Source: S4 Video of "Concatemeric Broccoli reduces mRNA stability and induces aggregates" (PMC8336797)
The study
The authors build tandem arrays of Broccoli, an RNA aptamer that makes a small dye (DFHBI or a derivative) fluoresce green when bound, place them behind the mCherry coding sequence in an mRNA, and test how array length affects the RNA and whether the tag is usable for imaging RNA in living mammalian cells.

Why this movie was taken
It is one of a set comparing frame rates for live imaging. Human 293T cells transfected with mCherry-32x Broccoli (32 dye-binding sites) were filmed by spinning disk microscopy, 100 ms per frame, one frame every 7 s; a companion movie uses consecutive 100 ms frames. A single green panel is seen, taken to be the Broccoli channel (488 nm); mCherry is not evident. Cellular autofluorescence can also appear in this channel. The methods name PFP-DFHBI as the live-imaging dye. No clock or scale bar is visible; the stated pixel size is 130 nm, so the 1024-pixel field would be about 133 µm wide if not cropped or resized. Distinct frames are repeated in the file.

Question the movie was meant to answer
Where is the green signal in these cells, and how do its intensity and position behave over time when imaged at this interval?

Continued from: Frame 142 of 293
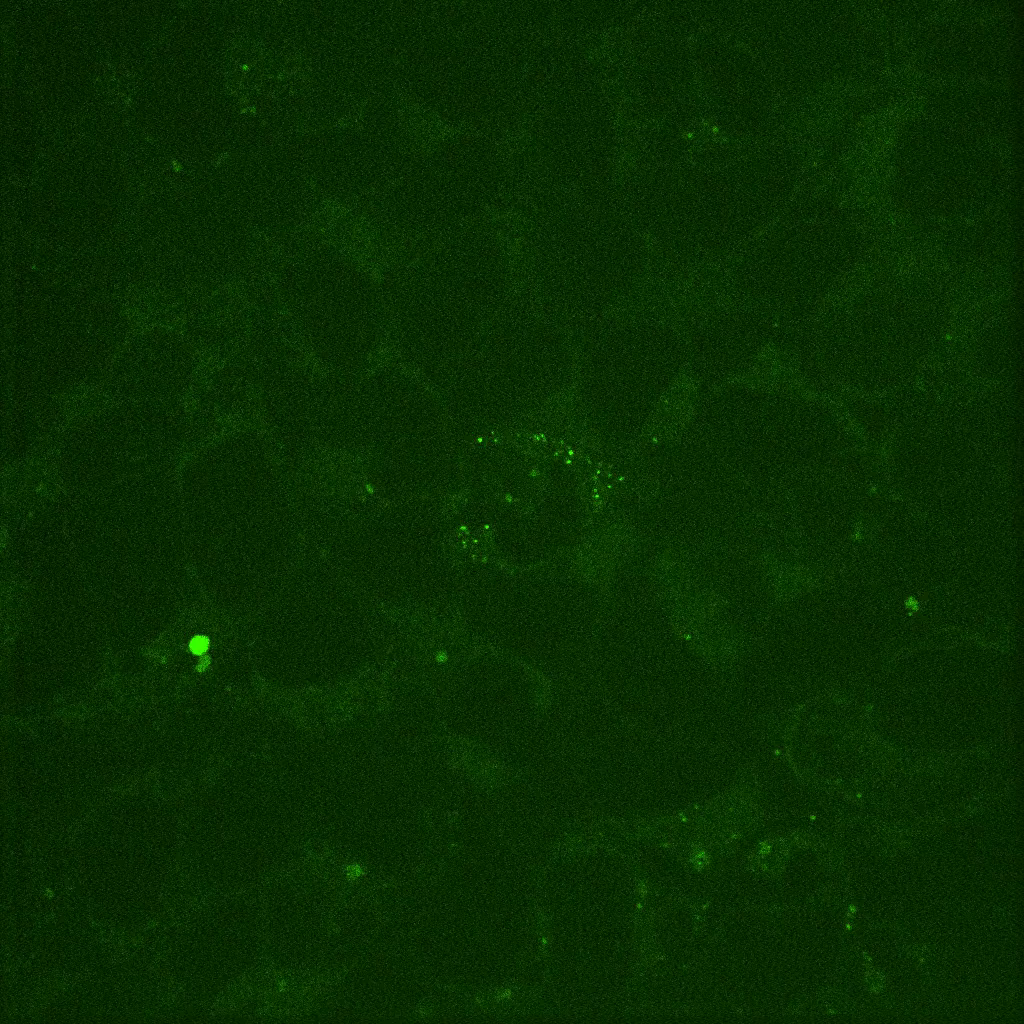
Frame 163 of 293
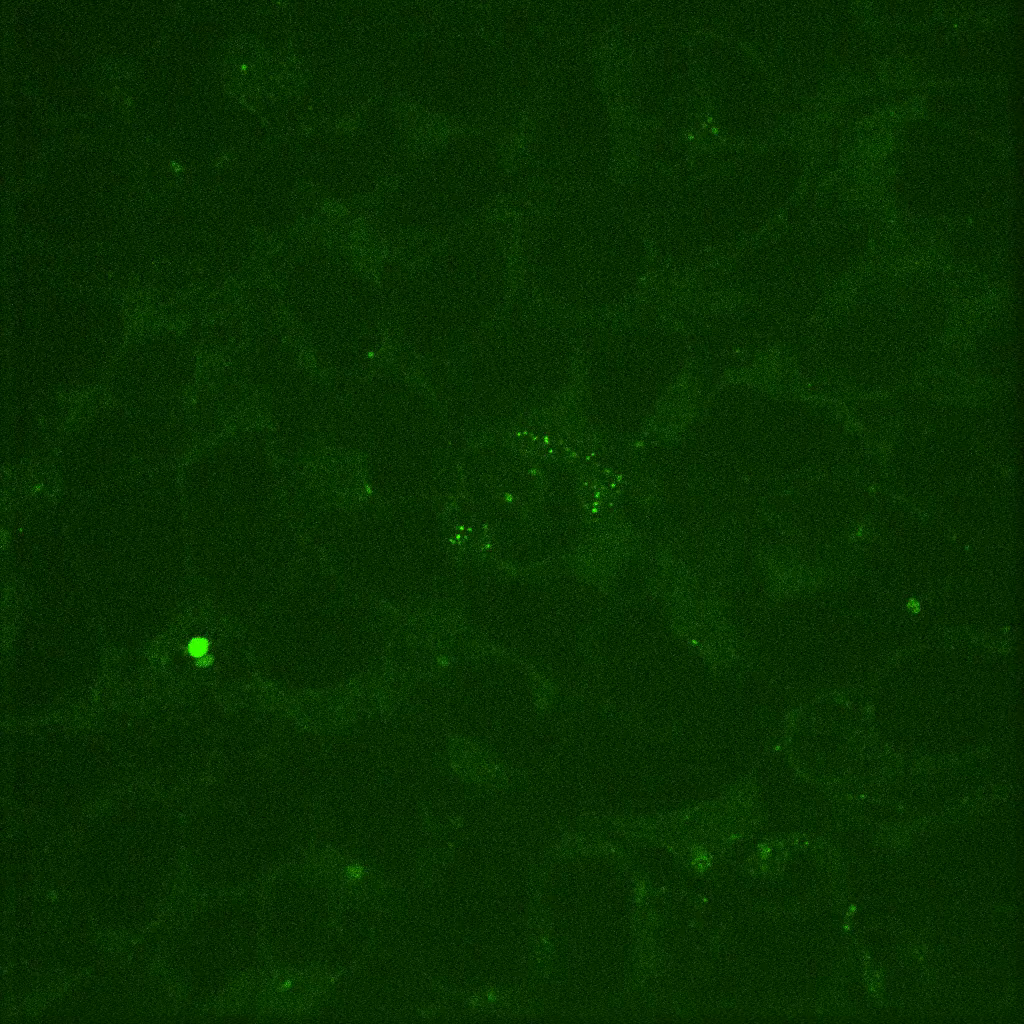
The central cell again thins its puncta and restores them around the presumed nucleus. One flank drops to about four scattered spots, then holds a compact group plus a nearby pair; the arc loses most of its spots and refills as a string, while the opposite flank goes from a narrow line to a loose cluster of about ten. Return to the same territories suggests a confined population moving within and through the optical section, as endosomes, lysosomes or RNA granules might; dye exchange alone would not explain the changing arrangement.

Both dim spots in the dark interior hold position and spacing throughout, so they still behave as tethered, of unknown depth.

The body below this cell fades again, as expected if it drifts in and out of the focal plane. In a neighbouring cell, a punctum brightens in place, arguing against uniform bleaching.

The large body's bent partner becomes a compact oval against it without merging, through deformation or rotation.

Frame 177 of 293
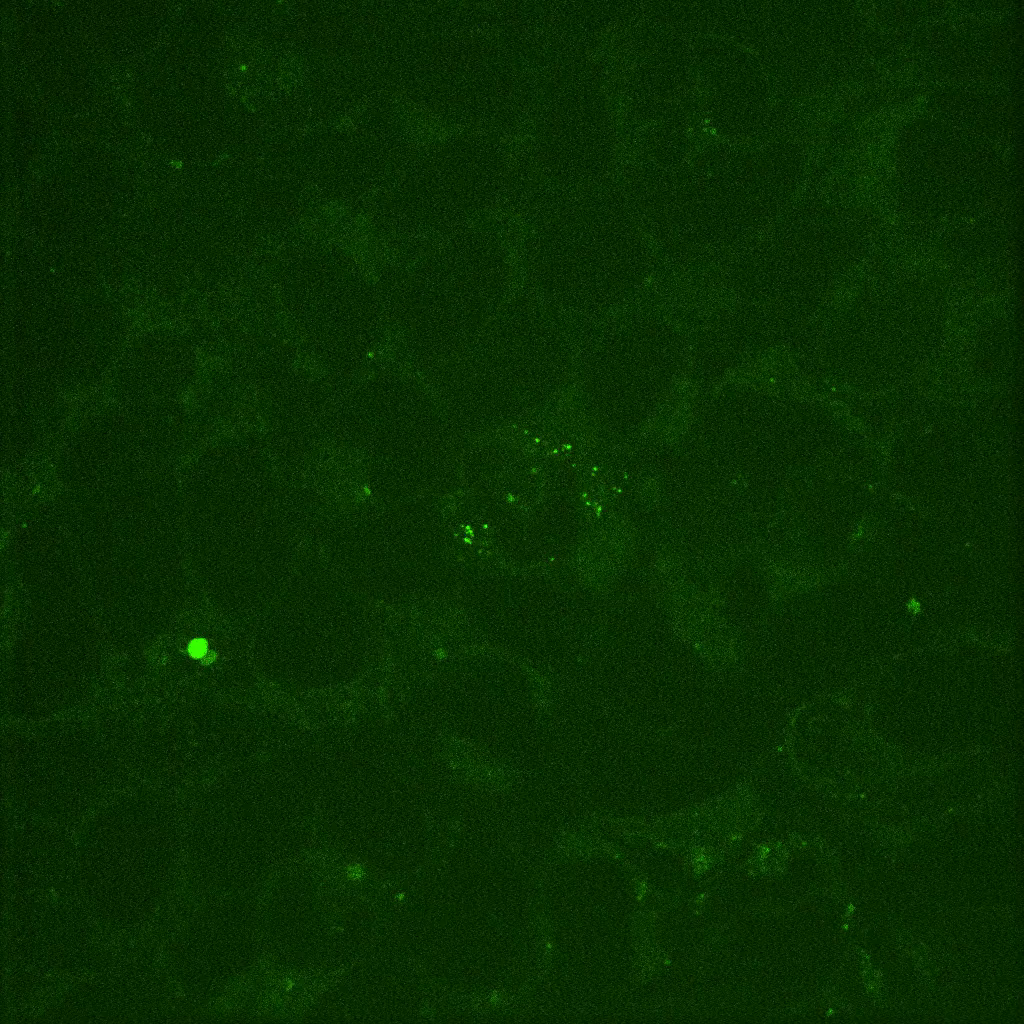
The central cell keeps reshuffling its puncta among the same perinuclear territories. On one flank, the compact group and its nearby pair open into a loose ring of about nine, then close into a tighter cluster; on the opposite flank, puncta do the reverse, packing and then spreading. The arc shifts its spots toward the middle and ends sparser. Because neighbouring territories change out of step, a uniform focus shift cannot explain it all. Local transport or jostling of endosomes, lysosomes or RNA granules is more likely, with some particles leaving the optical section. A lone punctum on the far nuclear margin is next seen several microns along it, possibly one particle making a run, though it could be two.

Both dim spots in the dark interior stay put, still consistent with tethering.

The large body barely moves while its partner swings about 25° around it and dims, staying in contact. They therefore seem to adhere without coalescing, unlike two freely fusing liquid droplets.

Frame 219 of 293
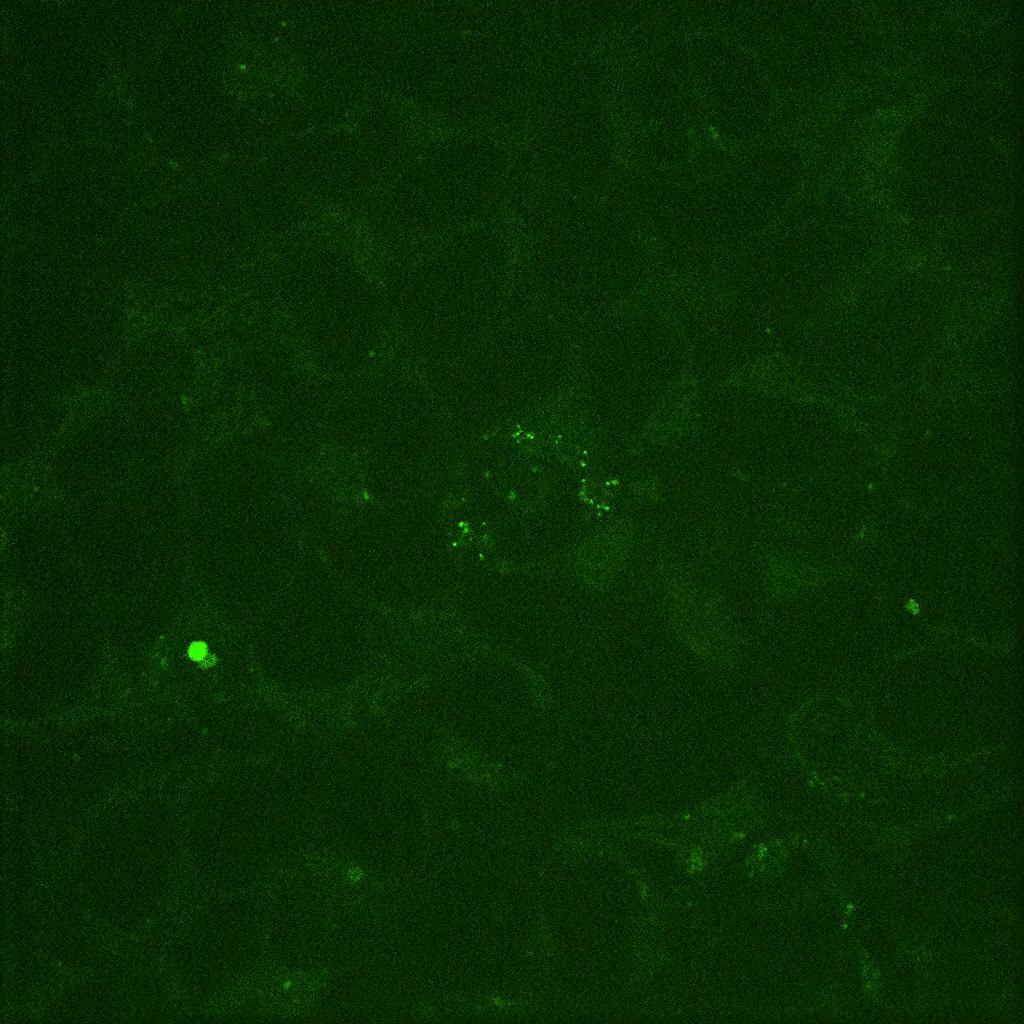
The central cell continues to shuffle its puncta within the same perinuclear territories. One flank opens its tight cluster into a loose spread, packs it into a short row, then loosens it again. The arc meanwhile drops to about two clear spots while the opposite flank stays well populated, then refills. This out-of-step recovery again favours local movement through the optical section by endosomes, lysosomes or RNA granules over bleaching.

The lone punctum on the far nuclear margin stays in one place for several views and then vanishes. If it did make the earlier run, it paused afterwards, as motor-carried cargo often does, but it may simply be a second particle.

Both dim spots in the dark interior persist, and a third appears near the nuclear edge and keeps its distance from them. This enlarges the apparently tethered population, though a resting particle above or below the nucleus would look similar.

The large body shifts by a few tenths of a micron with its partner, which becomes more ragged but still does not merge.

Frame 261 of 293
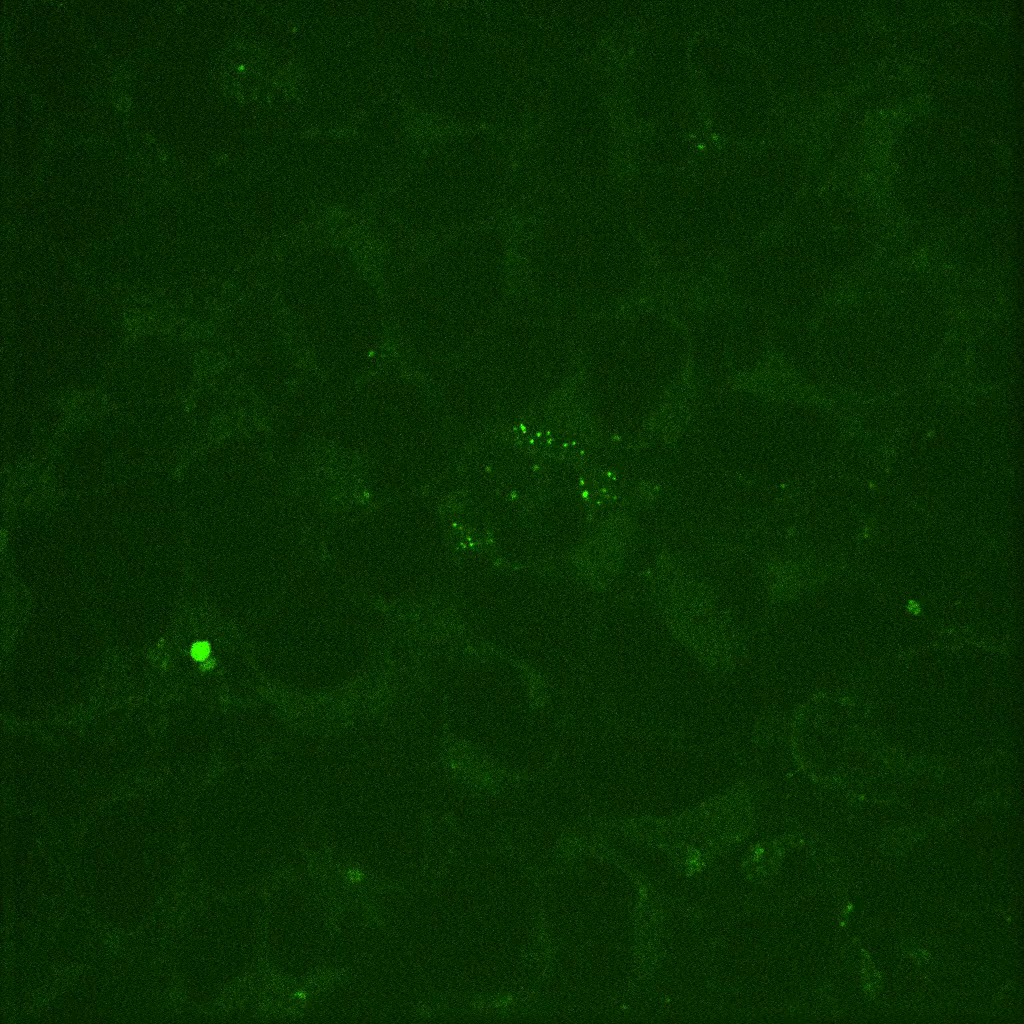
The central cell still keeps its puncta in the same perinuclear territories, but they do not all move alike. One flank goes from a loose ring to a short row, a tight clump and finally a short chain. The arc thins and then ends as a bright string of about ten. On the opposite flank, a bright punctum sits at the nuclear margin through several views while its neighbours scatter and regroup, so some particles probably dock while others move. Pausing cargo such as endosomes or lysosomes would fit, as would anchored RNA granules.

All three dim spots in the dark interior keep their spacing, supporting tethering. However, a spot in a neighbouring cell's hazy, probably cytoplasmic, region is just as still, so immobility alone does not indicate nuclear RNA.

An isolated punctum vanishes and returns brighter, which fits movement in depth or renewed dye binding, but not permanent bleaching. The large body shifts a few tenths of a micron while its partner becomes more compact, still without merging.

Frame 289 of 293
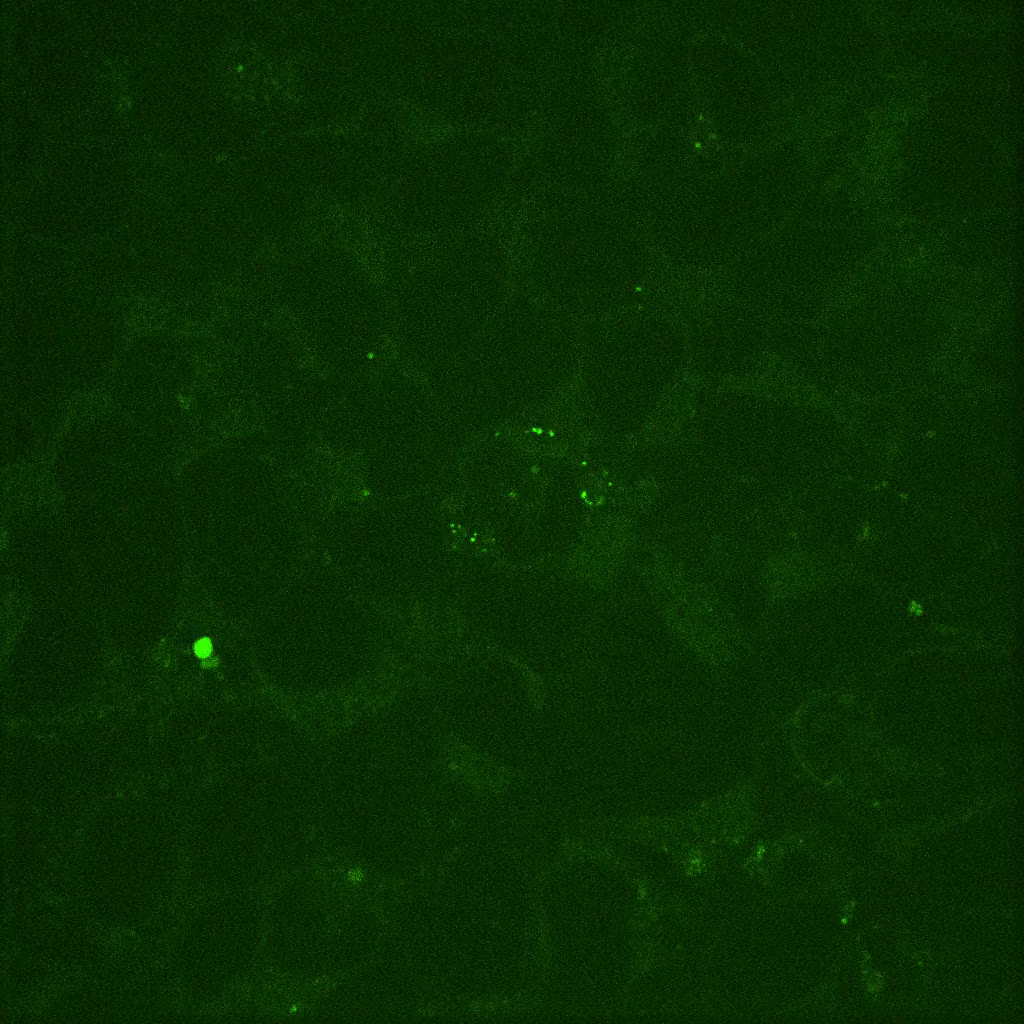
The central cell ends the movie with bright puncta still confined around its presumed nucleus, though their summed light is a little over half of the opening level. On the far nuclear margin two puncta appear and are gone by the next view, while the adjoining flank packs tightly and then loosens. The arc thins to about three clear spots. The opposite flank keeps a bright punctum in nearly the same place at the nuclear margin while its neighbours become a curved line. That mix fits docked and mobile particles, some crossing the optical section.

The signal has fluctuated between about half and four fifths of its start since the early drop, rather than falling steadily. In the companion film, the same puncta exposed without pauses fade to about a tenth in a second or two, so 43 exposures would leave almost nothing if light were not restored between them. The pauses therefore probably let fresh dye bind, as expected of Broccoli and not of ordinary autofluorescence. They do not prove it: dye in vesicles could also be renewed, and untransfected cells given the dye would be needed.

Two dim spots in the dark interior keep their spacing, although one nearly fades and returns. The third disappears, weakening my case for three tethered objects. An isolated punctum dims and recovers, probably through changes in depth. The large body becomes egg-shaped as its partner flattens beside it, through deformation or rotation.

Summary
In these 293T cells, mRNAs ending in 32 Broccoli aptamers should light up wherever folded RNA holds dye, though trapped dye and autofluorescent organelles can give similar signal. Times are frame numbers: the file holds 43 distinct views 7 s apart, nearly all repeated seven times, giving about 4.9 minutes.

At frame 1 one central cell held dozens of puncta, probably cytoplasmic, around its presumed nucleus; most other cells were hazy. Their summed light fell by about a quarter by frame 23, then fluctuated between about half and four fifths of the start without a steady decline. Through frame 289 the cell kept rearranging them within the same perinuclear territories. A cluster of about ten (frame 72) had thinned by frame 79, and the arc repeatedly emptied and refilled (frames 142, 163, 219). This fits confined particles moving within and through the optical section, with some docked late. Two dim spots inside the dark interior kept their places throughout, one of them faint until about frame 121.

Separately, a large saturated body approached a dimmer partner, which touched, bent and swung around it without visibly merging.

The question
The movie answers this partly. Signal lies mainly in puncta around the presumed nucleus of one cell, in scattered puncta elsewhere and in one very large body (frames 1, 128, 289). Puncta change arrangement between views but stay in the same territories (frames 72, 79, 177). After the early drop their brightness is largely sustained (frames 23, 58, 219, 289). A companion film of the same field, exposed without pauses, supplies the contrast: there these puncta lose half their light in about half a second and keep about a tenth after 1 to 2 s, while most other spots keep over 80%. Light must therefore be restored during the 7 s pauses, most simply by dye exchange; bound dye in the related Spinach aptamer isomerizes in light and escapes reversibly (PMC8016939). This makes Broccoli RNA the likeliest source in the central cell and autofluorescence the likeliest source of most other spots. Gaps of 7 s prevent tracking most individuals, and without an mCherry view or a dye-only control the assignment stays unproven.

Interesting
1. The central cell's puncta crowd and separate without lasting fusion (frames 72, 79, 128), mostly near the presumed nucleus. Rapid loss and recovery of light fits tagged RNA in granules or on organelles better than autofluorescent lysosomes; vesicles with renewable dye remain possible. I am confident of the confinement, less so of identity. Co-imaging LysoTracker and mCherry RNA FISH, dye-treated untransfected cells, and nocodazole to remove microtubules would test this.

2. Two dim spots hold position inside the dark interior while puncta around them move (frames 1, 128, 177, 289). In the companion film they keep 70% or more of their light when the puncta have gone nearly dark, so they are probably autofluorescent bodies above or below the nucleus rather than transcription sites. I am sure they are nearly immobile and unsure of their depth. Z-stacks with a DNA stain, and the same field without dye, would help.

3. The large body and its partner touch and deform or rotate without merging (frames 128, 177, 289). The partner also fades slowly in the companion film, which favours debris or an autofluorescent inclusion over Broccoli RNA; the body's own saturation hides its fading. Contact is fairly clear; composition is unknown. RNA FISH, a membrane dye and photobleaching recovery would distinguish these.

